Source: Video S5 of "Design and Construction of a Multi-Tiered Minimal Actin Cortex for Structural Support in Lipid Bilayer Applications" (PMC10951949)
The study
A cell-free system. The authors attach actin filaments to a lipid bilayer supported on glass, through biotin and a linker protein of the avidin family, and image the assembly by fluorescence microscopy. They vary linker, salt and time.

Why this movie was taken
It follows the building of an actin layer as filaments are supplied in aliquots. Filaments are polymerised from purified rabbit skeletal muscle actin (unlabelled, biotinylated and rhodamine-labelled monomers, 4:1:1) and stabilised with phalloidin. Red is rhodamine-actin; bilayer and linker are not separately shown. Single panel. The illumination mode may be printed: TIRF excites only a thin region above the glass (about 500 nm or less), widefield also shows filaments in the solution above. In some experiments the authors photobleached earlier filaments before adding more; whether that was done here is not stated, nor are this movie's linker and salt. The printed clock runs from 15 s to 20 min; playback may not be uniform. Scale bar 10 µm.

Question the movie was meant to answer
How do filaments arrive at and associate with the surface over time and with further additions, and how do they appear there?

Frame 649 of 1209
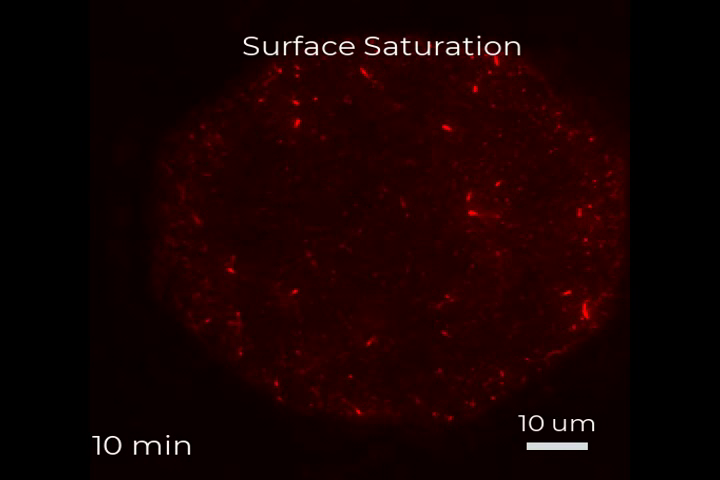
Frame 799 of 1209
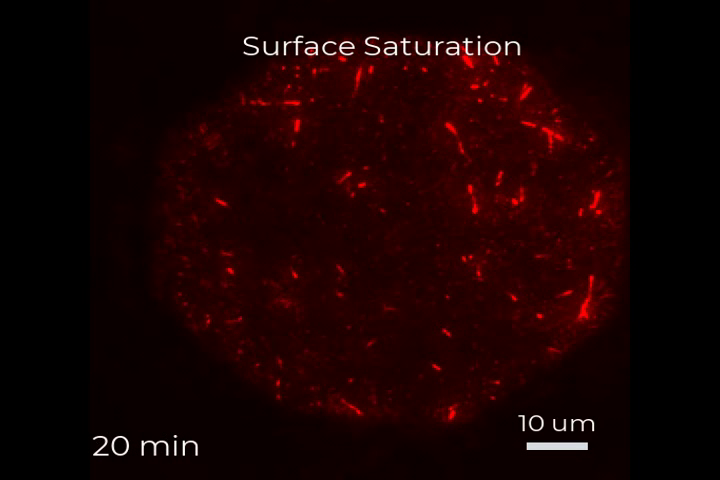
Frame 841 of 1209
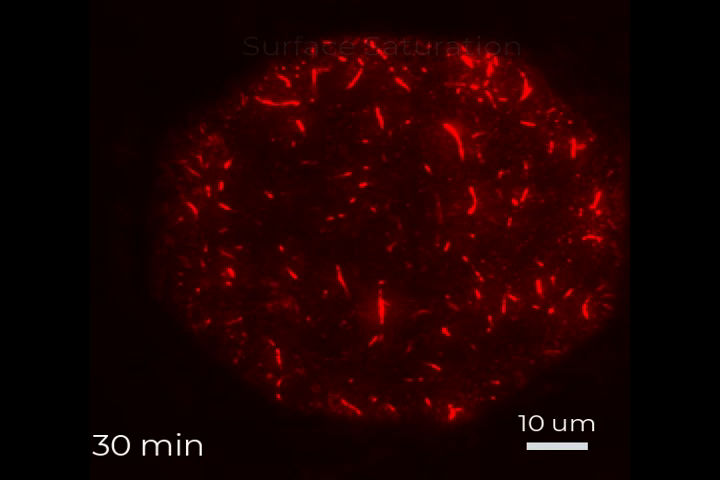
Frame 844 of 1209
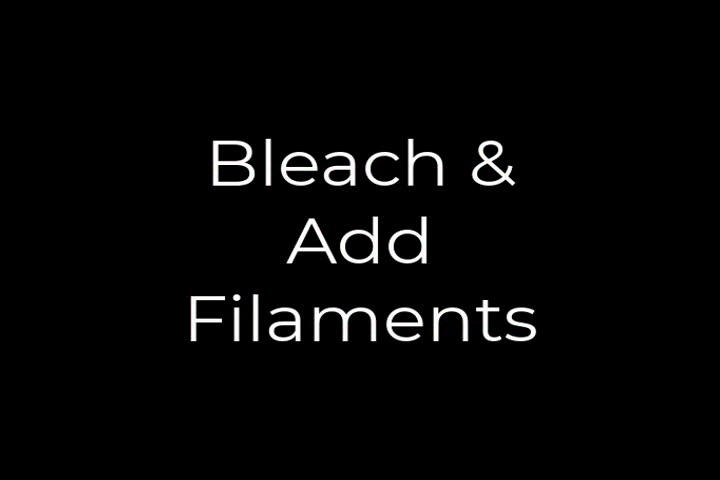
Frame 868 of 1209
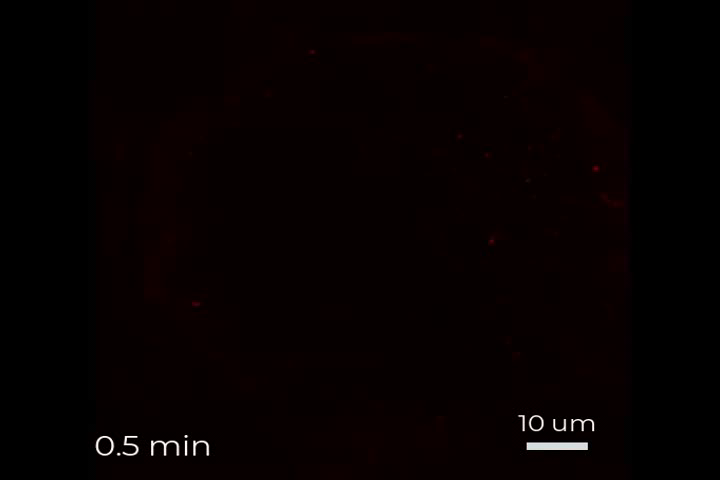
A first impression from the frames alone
Filaments appear to be held at one small anchor near an end, and one anchor is visible before its filament. Seen: the upper-right curved filament starts as a spot at 10 min of round three. A filament then extends from it and changes bend and direction while its upper end keeps its place. In round four several filaments turn about one nearly fixed end, and one straightens from a hook. First-round filaments lay pinned along their length. Known: a semiflexible filament bound at one place should pivot and fluctuate, and a single lipid tether on a fluid bilayer should wander. Inference: the anchor is either several bonds clustered at one end or a bond to immobile dark actin. The layer would then have moved from whole-length adhesion to end-grafting, which the caption 'Surface Saturation' does not describe.

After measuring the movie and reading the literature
Some late filaments hold on by one part
Once the surface is crowded with actin, most newly arriving spots are gone a minute later, but some filaments stay held by a short fixed part while the rest waves in and out of the thin lit layer, as the authors already describe for this very movie.

Two limits come first. Most new spots in the late rounds do not stay: only 62 of 216 in round three and 39 of 156 in round four are still lit at the same place one image later, above the shifted-image control of 18.5 and 10.2 but a minority. And at one image a minute the identity of a tail between images cannot be tested.

Within those limits the observation is real. When filaments are first supplied they lie down and stay: 329 of 336 filament-sized objects were wholly in place a minute later. In round three only 69 of 156 were, with 55 partly kept and 32 gone; in round four 90 of 180, 44 and 46. Crowding does not explain this. In early, sparse round two 53 of 60 were wholly kept over a minute, against 59 of 108 and 74 of 121 in the later halves of rounds three and four at similar lit area. Drift is at most 0.3 pixel.

The first reader's filament begins as a short bright segment in frames 643 and 658, gains a tail by 673, and bends differently in later images while its bright end moves 0.35 µm rms. A second site shows a tail, loses it, shows it again, and later becomes one end of a bridge between two fixed spots. Four followed round-four ends move 0.09-0.27 µm. Among sites chosen for persistence, reach varies by more than 2 µm at 13 of 28 and 7 of 14, and 9 and 4 begin as a spot.

The simplest reading, for the filaments that stay, is partial attachment: the bound stretch remains in the thin lit layer and the free remainder shows only when it dips toward the glass. Depth is inferred here. Video S2 gives modest support: 7 of 30 TIRF spots become long in widefield, 16 are not found. Video S4 is unclear.

The authors already say this, citing this movie: at saturation most filaments remain in solution, those that bind attach with only part of their length, and the tethered remainder wavers freely (caption). The first reader's complaint that the caption misses it does not hold for the full caption and text. Figures 3, 5, 7, 8 and 9 add nothing on anchors.

Left open is what holds the still ones. Lipids are fluid, so several bonds or the dark network are candidates. Five comparisons with earlier layers found no significant overlap. The held part is not shown to be an end, so 'end-grafting' of the layer is not supported.

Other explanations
1. Visitors that land and leave, or separate filaments replacing one another: this is the majority behaviour among new spots (154 of 216 and 117 of 156 not found at the same place one image later). As the explanation of the filaments that do stay, about 0.08; for A's first appearance about 0.2, because of the gap at 673.

2. Anchor bound to dark, bleached actin rather than to lipid: about 0.3, undecided. Sites are slightly brighter than surroundings in earlier layers but never significantly: round-three sites, end of round one p=0.17 and of round two p=0.27; round-four sites, end of rounds one, two, three p=0.12, 0.20, 0.17. Rounds may be slightly out of register.

3. Several bonds clustered in a short stretch: about 0.5; fits the elongated bright segment, not testable here.

4. Drift, video blending, display scaling or density: below 0.03.

5. A true end-grafted brush: about 0.1. The held part is not shown to be an end; site B ends as a bridge between two fixed spots; most arrivals do not stay.

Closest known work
PMC10951949 (source paper, opened): same movie, same conclusion. Left over: only the numbers, that is, wander of anchors, kept fractions, and the minority of arrivals that stay.

PMC7175421 (opened at passages), the nearest other paper opened: filaments on a supported bilayer diffuse within a membrane-bound network and those longer than 1.5 µm are confined by it. Same: network limits mobility. Differs: whole filaments moving in the layer, another linker, no held part with a free tail.

PMC3545444 (abstract only): minimal cortex with myosin. PMC7616522 (abstract only): protocol for membrane-tethered cortices.

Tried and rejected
Anchors over earlier, bleached filaments: 0 of 5 comparisons significant. Anchoring as the rule for late arrivals: rejected, only 62 of 216 and 39 of 156 new spots stay one image. S4 as a repeat: increase at threshold 40 not clear at threshold 80. Density as the cause of the difference between rounds: rejected by the sparse round-two control. First persistence run returned nothing and was rerun; a failed drift check was rerun successfully. S4 sampling was every tenth decoded frame number, so its counts are indicative. No diffusion constant for anchors was made, because sites were selected for being still.

